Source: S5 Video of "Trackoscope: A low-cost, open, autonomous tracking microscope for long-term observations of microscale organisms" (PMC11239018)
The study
The authors build a low-cost microscope whose motorised XY stage moves the optics to keep a user-selected organism in view (image-based tracking with OpenCV), and test it on organisms of different sizes and speeds.

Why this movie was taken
It is the long-duration example for a multicellular animal, the tardigrade Hypsibius exemplaris (about 150 µm), in water in a plastic petri dish that also holds other tardigrades and plant material. No genetic or drug treatment and no fluorescent marker is described. After a title card, the left panel is the microscope view; because the optics follow the animal, the background can shift. The small green dot on the animal is probably the tracker's estimated centre (not explained). The right panel is the trajectory map in µm from the start: green line, path; blue hexagon, current position. The track lasts 6.5 h, shown at 64x speed. A red clock, apparently time of day, reads 20:31:12 in the last frame. Scale bar 100 µm. The objective is not stated.

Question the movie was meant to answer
How does a tardigrade move and behave in the dish over several hours?

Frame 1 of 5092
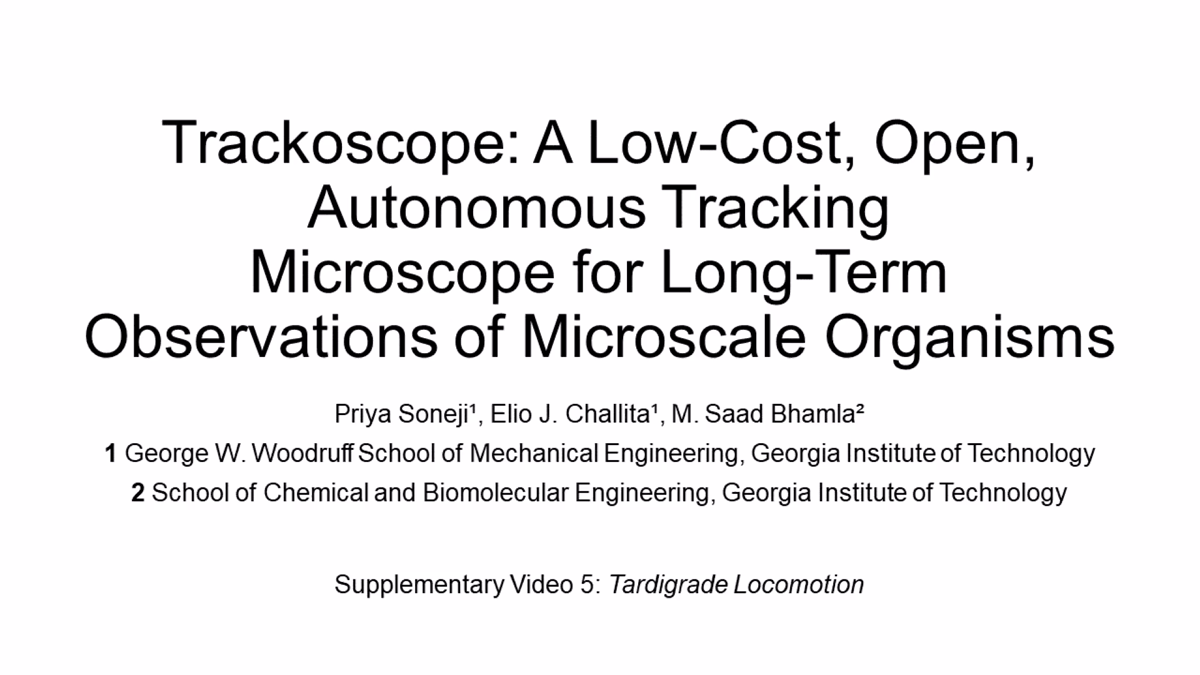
The subject is a single tardigrade, *Hypsibius exemplaris*, a freshwater animal about 150 µm long that walks rather than swims. It has four pairs of clawed, unjointed legs. Muscles attached to its flexible cuticle, each a single cell or nearly so, pull against a pressurised body cavity that serves as a hydrostatic skeleton, while a brain and four ventral ganglia, one per leg pair, coordinate stepping. In other work on agarose, adults walked at 0.23 ± 0.08 body lengths per second; the first three leg pairs stepped in insect-like patterns, and the differently built hind legs stepped in coordination with them [PMC11410187]. A grasping role has been proposed for the hind legs [PMC6837179]. On stiffer agarose the animals often lost their grip and could not walk [PMC11410187], so smooth plastic probably gives claws little purchase. Plant material probably offers both footholds and, through attached algae or cell contents, possible food for its piercing stylets.

The experiment asks how this machinery is used over 6.5 h: when the animal travels, turns, searches locally or stays put, and whether plants or other tardigrades alter its path. At 64x, successive frames lie several seconds apart, so the record should reveal behavioural bouts rather than individual steps.

Only the title card is showing, so the animal's posture, activity and surroundings cannot yet be judged.

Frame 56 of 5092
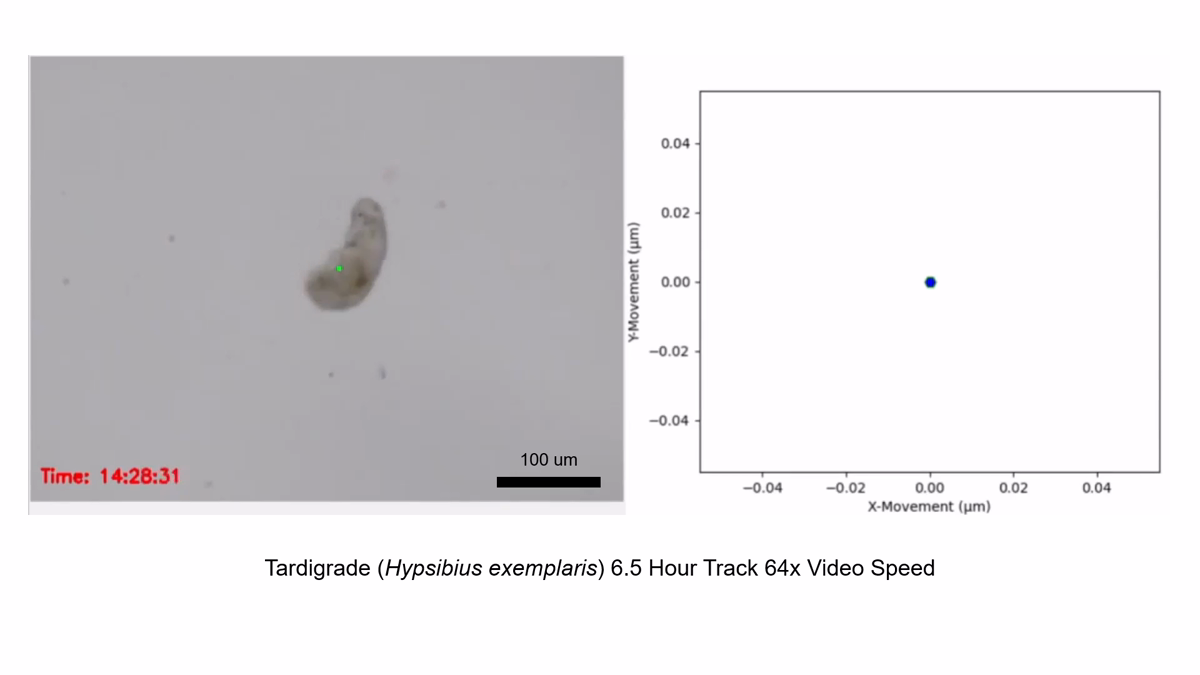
The tardigrade is active but going nowhere: it bends and moves its limbs without gaining ground. It seems to lie on its side, curled toward its belly, since a stubby leg projects into the concave side at 14:28:10. By 14:28:31 that leg no longer stands out and the curl has opened somewhat, while the animal keeps its place among the nearby specks and the track stays at its origin. The narrower, clearer end with a small dark spot, possibly an eye, is probably the head; the brownish middle and rear probably hold the gut and storage cells.

Curling probably reflects shortening of ventral muscles, with body-cavity pressure and opposing muscles helping it reopen. No plant material is in view, so claws pushing against water or smooth plastic may find no hold, though a voluntary pause would look similar. Two poses 21 s apart cannot reveal a stepping rhythm.

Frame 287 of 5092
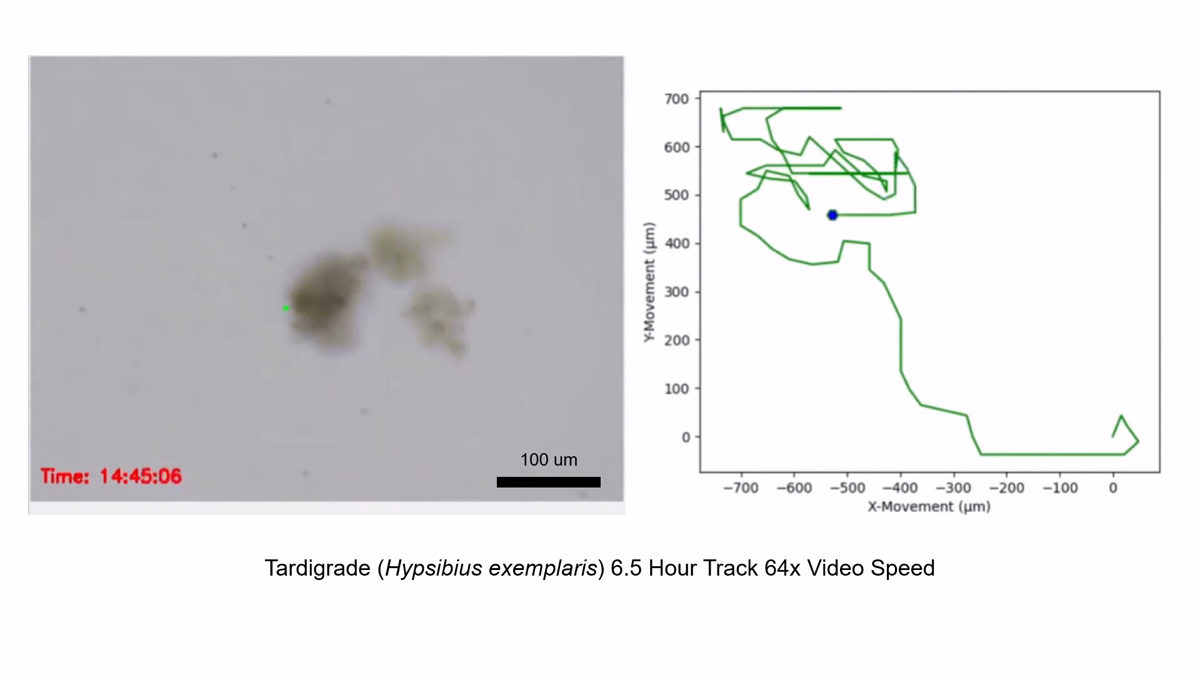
The tardigrade has switched from writhing in place to travelling, and then to staying around loose, probably plant-derived clumps. Until 14:32:56 it keeps its place among the specks, but between 14:31:01 and 14:32:56 it swings its head end for end by curling over. By 14:34:11 it lies about 400 µm away on the map with a clump nearby. It is still curled in these views, so drift or tumbling could have helped carry it. From 14:35:32 it is against a clump, which stays with it and turns around it by 14:38:42 while a second clump holds its bearing. Its path becomes a tangle of loops and reversals within roughly 400 µm. It bends against a clump again at 14:39:18, and by 14:45:06 its outline is lost in a dark, blurred mass, so it has probably climbed onto or into a clump, above or below focus.

Its claws can probably hook this material, and contact may favour turning and local search; feeding cannot be seen. The clumps change their arrangement, so the animal may be dragging them, or water may be carrying both. Some late loops could therefore reflect drift or tracking of the clump. Leaving apparently bare plastic weakens my earlier suggestion that lack of footholds alone held it there.

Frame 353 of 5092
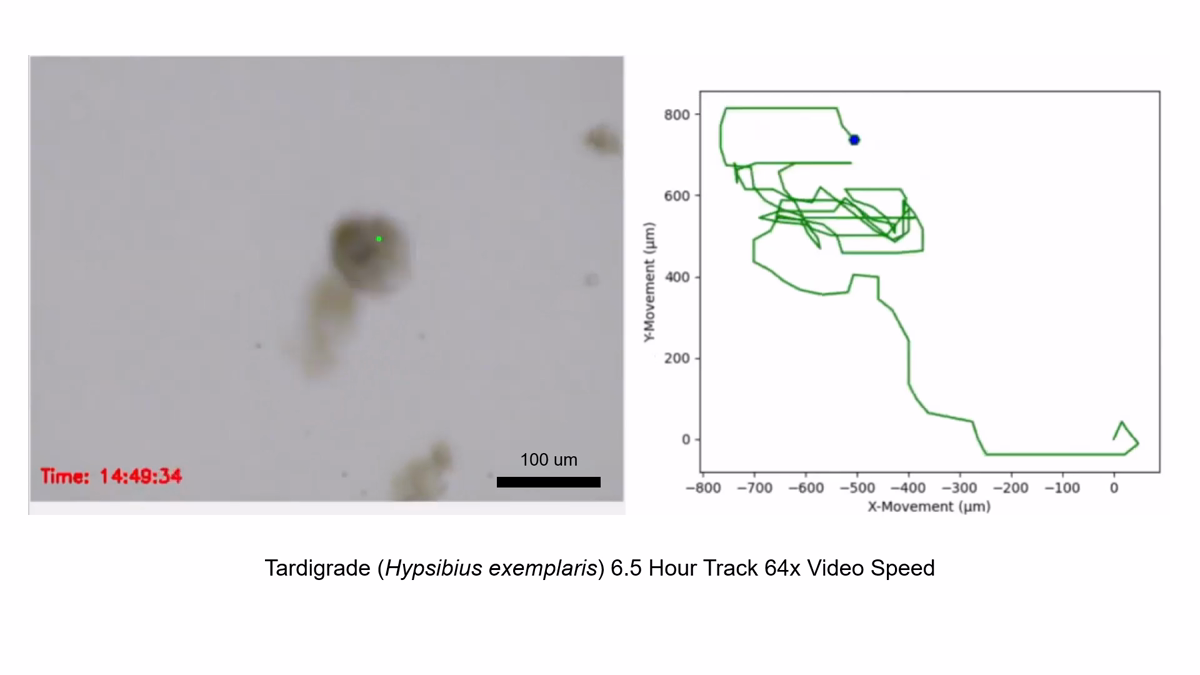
The tardigrade stays coupled to the loose clumps, alternately curling and stretching against them. It is a compact ball at 14:45:44, extends with one end among the clumps by 14:48:20, bends sharply at 14:48:58 and is rounded again at 14:49:34. The ball is broader than the stretched body, which favours curling over a simple end-on view. Reopening within minutes, in water, argues against a tun, the dried-down dormant state. Body muscles are probably working against cavity pressure as claws catch material that yields instead of anchoring them.

The mapped position holds until at least 14:47:01 although posture changes, then shifts about 350 µm between 14:48:20 and 14:48:58. Debris remains beside the animal and lies along a new direction, so claws are probably snagged and towing it, though drift could move both. The tracker sometimes marks debris, making small loops unreliable. The animal's clear outline beside the clump at 14:45:44 weakens my idea that it had climbed inside; blur more likely reflects tilting or lifting out of focus.

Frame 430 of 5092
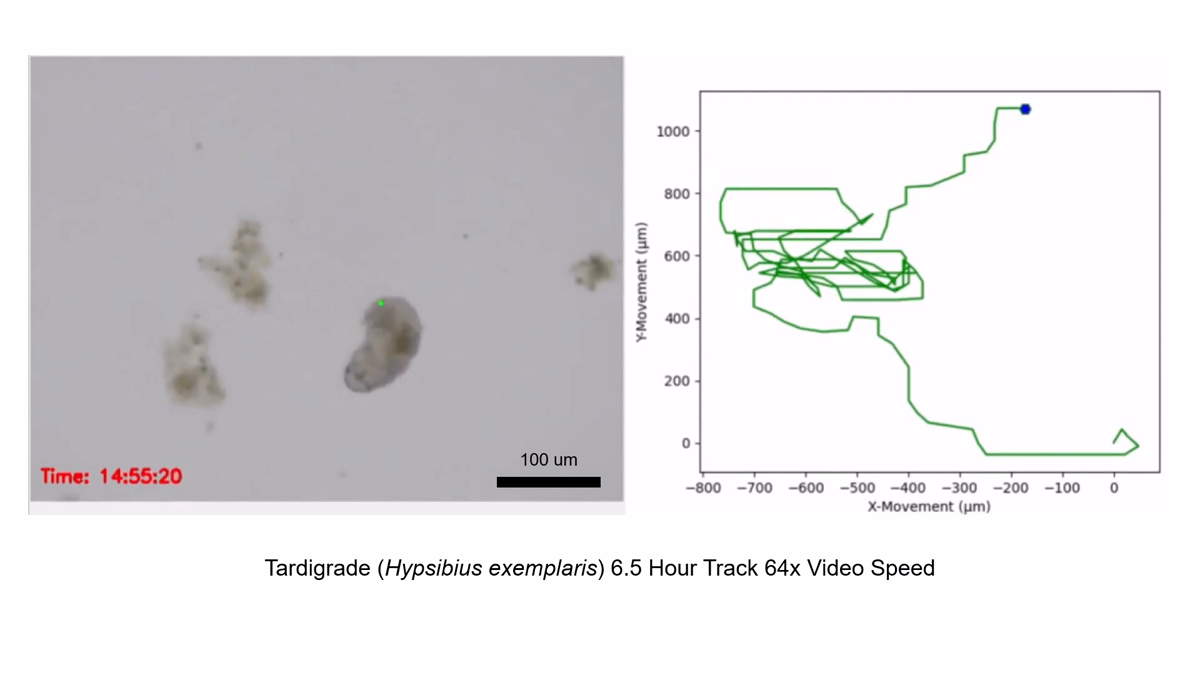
The tardigrade works itself free of the debris. Through 14:51:30 it stays balled up, and attached material swings around it while a neighbouring clump keeps its place. This favours the animal turning its load over water moving everything. It stretches by 14:52:08 with one end in the tangle, bends at 14:53:25 still joined to a clump, and by 14:54:03 lies clear of debris, arched with stubby legs spread. Body extension has probably pulled the claws loose. Nearby clumps then hold still while it shifts about 70 µm and curls again, so it can move itself without them, though less efficiently than in walking.

The map misses that 70 µm, yet earlier shifts over 200 µm when free clumps move only about 45 µm in view. My earlier displacements and flat stretches were therefore read too literally. The mapped departure after 14:52:08 suggests release, but its distance and speed are uncertain.

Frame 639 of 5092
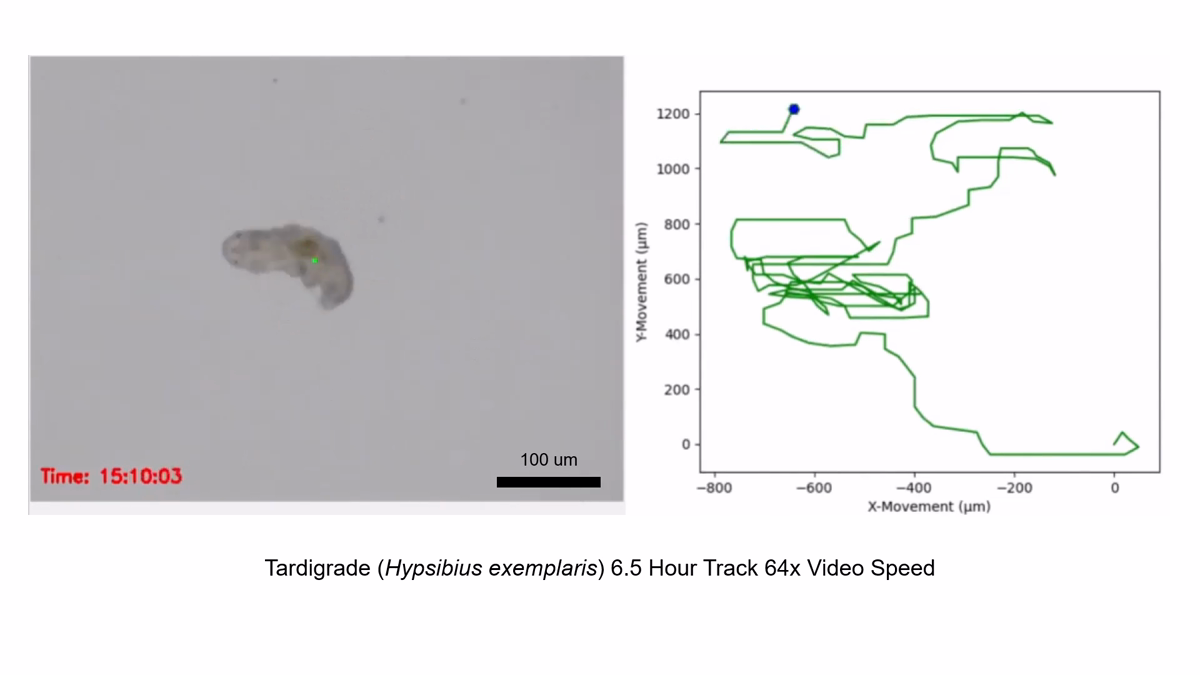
The tardigrade travels away from the clumps unburdened, in slow, roundabout moves. It drifts or crawls back until its curled back touches a clump at 14:57:51, is off it by 14:59:47 with nothing attached, and by 15:02:25 lies on the far side of both clumps, about 290 µm from its previous place. By 15:10:03 no debris is in view. The clumps keep their spacing, and the animal's earlier reversal argues against a steady current carrying it.

The crossing averages only about 2 µm/s, far below walking speeds on gel. The head swings widely, pointing almost opposite ways at 15:04:58 and 15:07:30, while the trunk alternately bends and straightens. Side-on legs suggest that claws catch the plastic only occasionally, so trunk muscles mostly reorient the body rather than propel it.

This brief contact weakens my idea that touching debris favours local search; snagging may explain the earlier stay better. For the crossing, the map agrees with the clumps.

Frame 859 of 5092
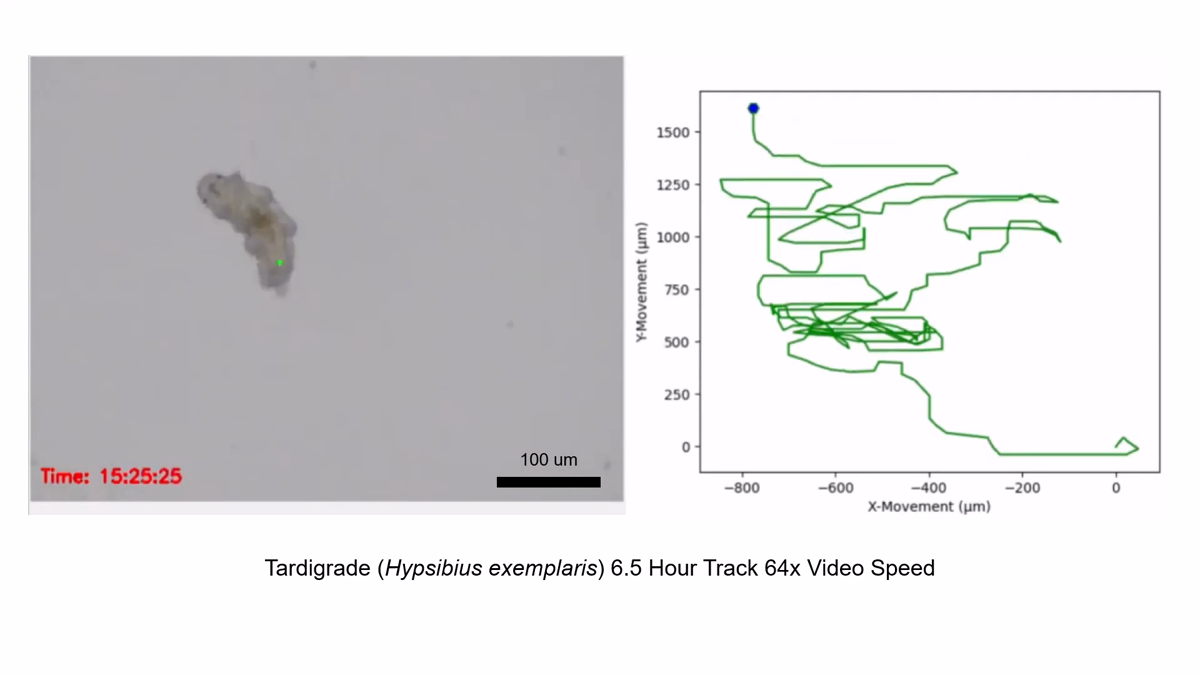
The tardigrade makes a wide detour back past the plant-like clumps and leaves without being caught. Debris reappears by 15:12:37. From 15:15:10 to 15:20:20 what looks like the same pair of clumps changes from one side of the animal's path to the other while keeping its spacing. In that time the animal shifts away by about 125 µm, then moves roughly 300 µm past the pair, at 1–2 µm/s. It stays some 200 µm off in the views, so it shows no sign of homing on the debris; without contact, its claws have nothing to snag.

The trunk still bends and reopens, turning the head between legs of the journey. At 15:25:25 the body is straighter, with legs spread on both sides, so the animal has rolled from its side to lie back-up or belly-up. If the belly faces the plastic, both leg rows could press on it, which may help the straighter departure on the map, though no landmark confirms that speed. Paired dark spots, seen at 15:12:37 and now, fit two eyes and strengthen my head identification.

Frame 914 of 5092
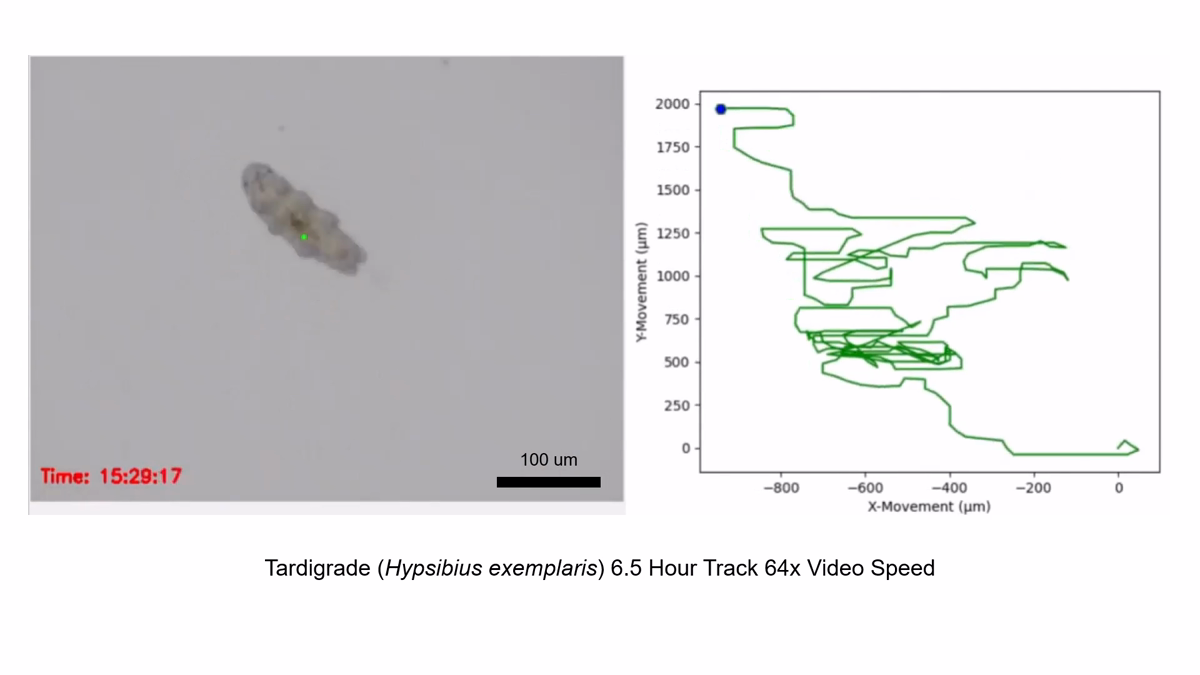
The tardigrade now crawls head first and no longer writhes on its side. Both leg rows and, in most views, both eye spots stay visible for almost four minutes, so it keeps one face to the plastic. Belly-down is more likely, because from 15:26:39 to 15:27:57 it advances about 125 µm past a plant-like clump, in roughly the direction its head points. Nearby specks initially hold their spacing to the clump as the head passes them, which argues for active crawling over shared drift.

Its speed is still only about 1.6 µm/s, roughly one body length in a minute and a half, so an upright posture restores direction but not gel-like walking speed. Claws probably still slip on the plastic.

The head swings from one side to the other by 15:27:20 and back by 15:28:39, with the trunk straightening behind it. Asymmetric trunk contraction probably steers these zigzags. The animal leaves the clump without touching it, again showing no homing.

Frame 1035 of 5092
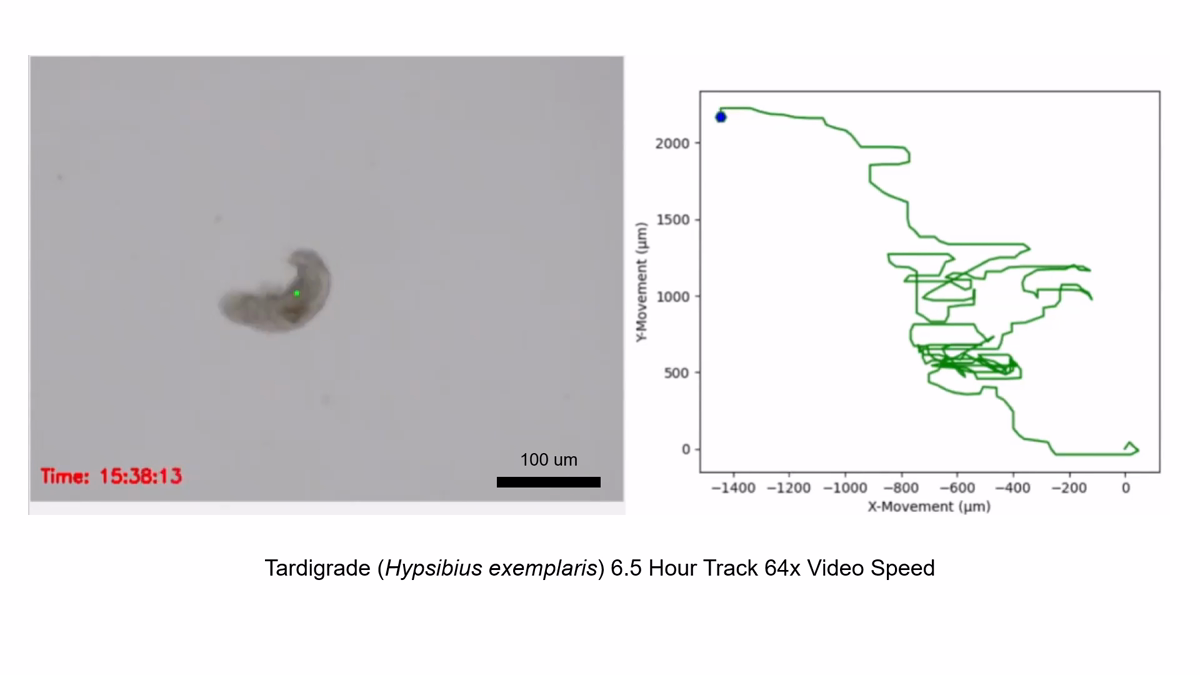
The tardigrade keeps crawling head first, meets another tardigrade almost head to head, turns away, and later curls up again. At 15:30:32 a paler, smaller animal, about 130 µm long, faces it with the two heads only about 30 µm apart. By 15:31:10 both have reoriented: the neighbour has swung round so that its head points away, and the tracked animal is bunched at the rear and bent, its head now leading on a new course. The neighbour is out of view by 15:31:49. In other work tardigrades often compress at the rear and reorient after a stop [PMC11410187], so this looks like an ordinary stop-and-turn, perhaps prompted by the encounter. Touch is not visible, but views are about 40 s apart and could miss it. The path does not loop back, so there is no sign of attraction. The neighbour's paleness may mean a younger animal, a less filled gut or fewer stores; the darker gut region supports the tracker having kept the original animal.

The map gives roughly 500 µm of net travel in nine minutes, about 1 µm/s. Swings of the trunk between oblique and straight poses fit the steering suggested before. At 15:38:13 the body is hooked toward its belly in side view, so it has probably rolled off its legs, perhaps after losing claw hold. Upright crawling has lasted about twelve minutes in this bout.

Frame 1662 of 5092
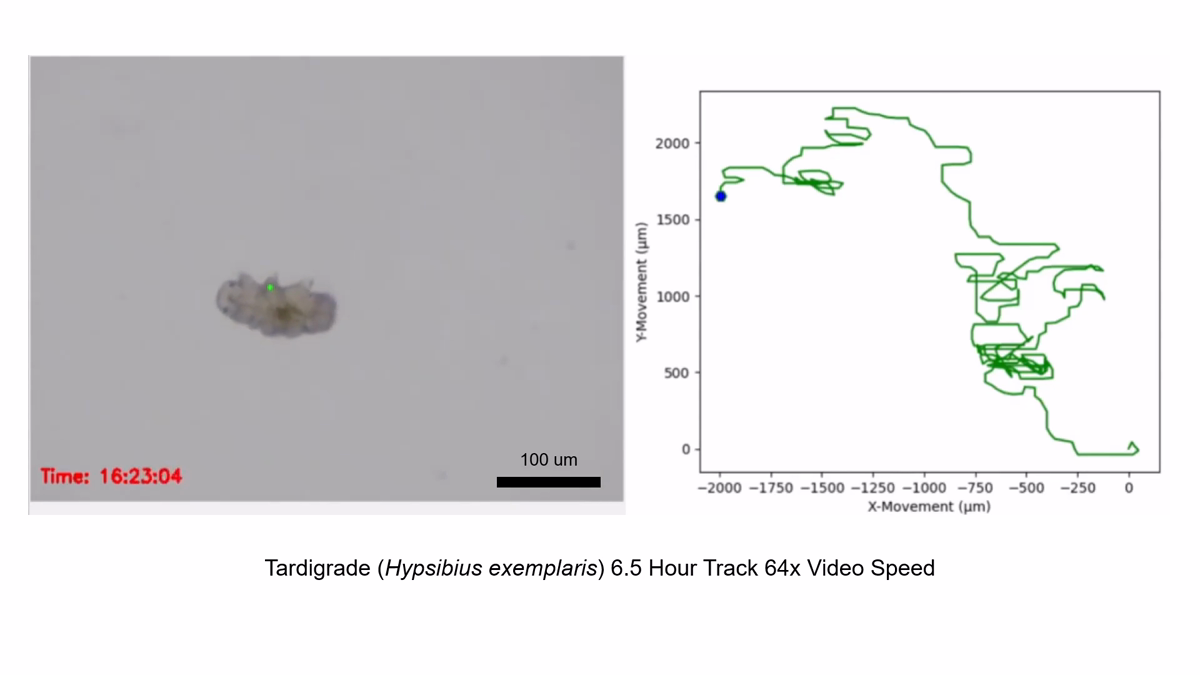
The tardigrade stops travelling after a spell of writhing and another encounter with debris. From 15:38:51 to 15:47:13 it repeatedly curls into a hook or ball and reopens, with a looping track and little net progress. At 15:49:44 its head reaches a small clump, which stays against it until about 15:54:13 while the body swings from one side of the clump to the other and the clump turns with it. This fits snagged claws. It is clear of the clump from 15:54:51, lies some 200 µm away by 16:00:39, and crawls off at roughly 1.2 µm/s on the map.

From about 16:08:56 the map is flat, and this time the specks confirm it: up to 16:23:04 the animal shifts by only about 5 µm relative to them. It has stopped while still long, about 165 µm at 16:10. Only afterwards does it shorten, to about 140 µm by 16:18 and 120 µm by 16:23, growing slightly broader. Longitudinal trunk muscles are probably contracting slowly against the fluid-filled cavity; the shortening follows the stop and so did not cause it. Spread legs argue against a tun. It may be resting, slipping or lying on its back, so facing the plastic squarely, which I had linked to travel, is not enough for it.

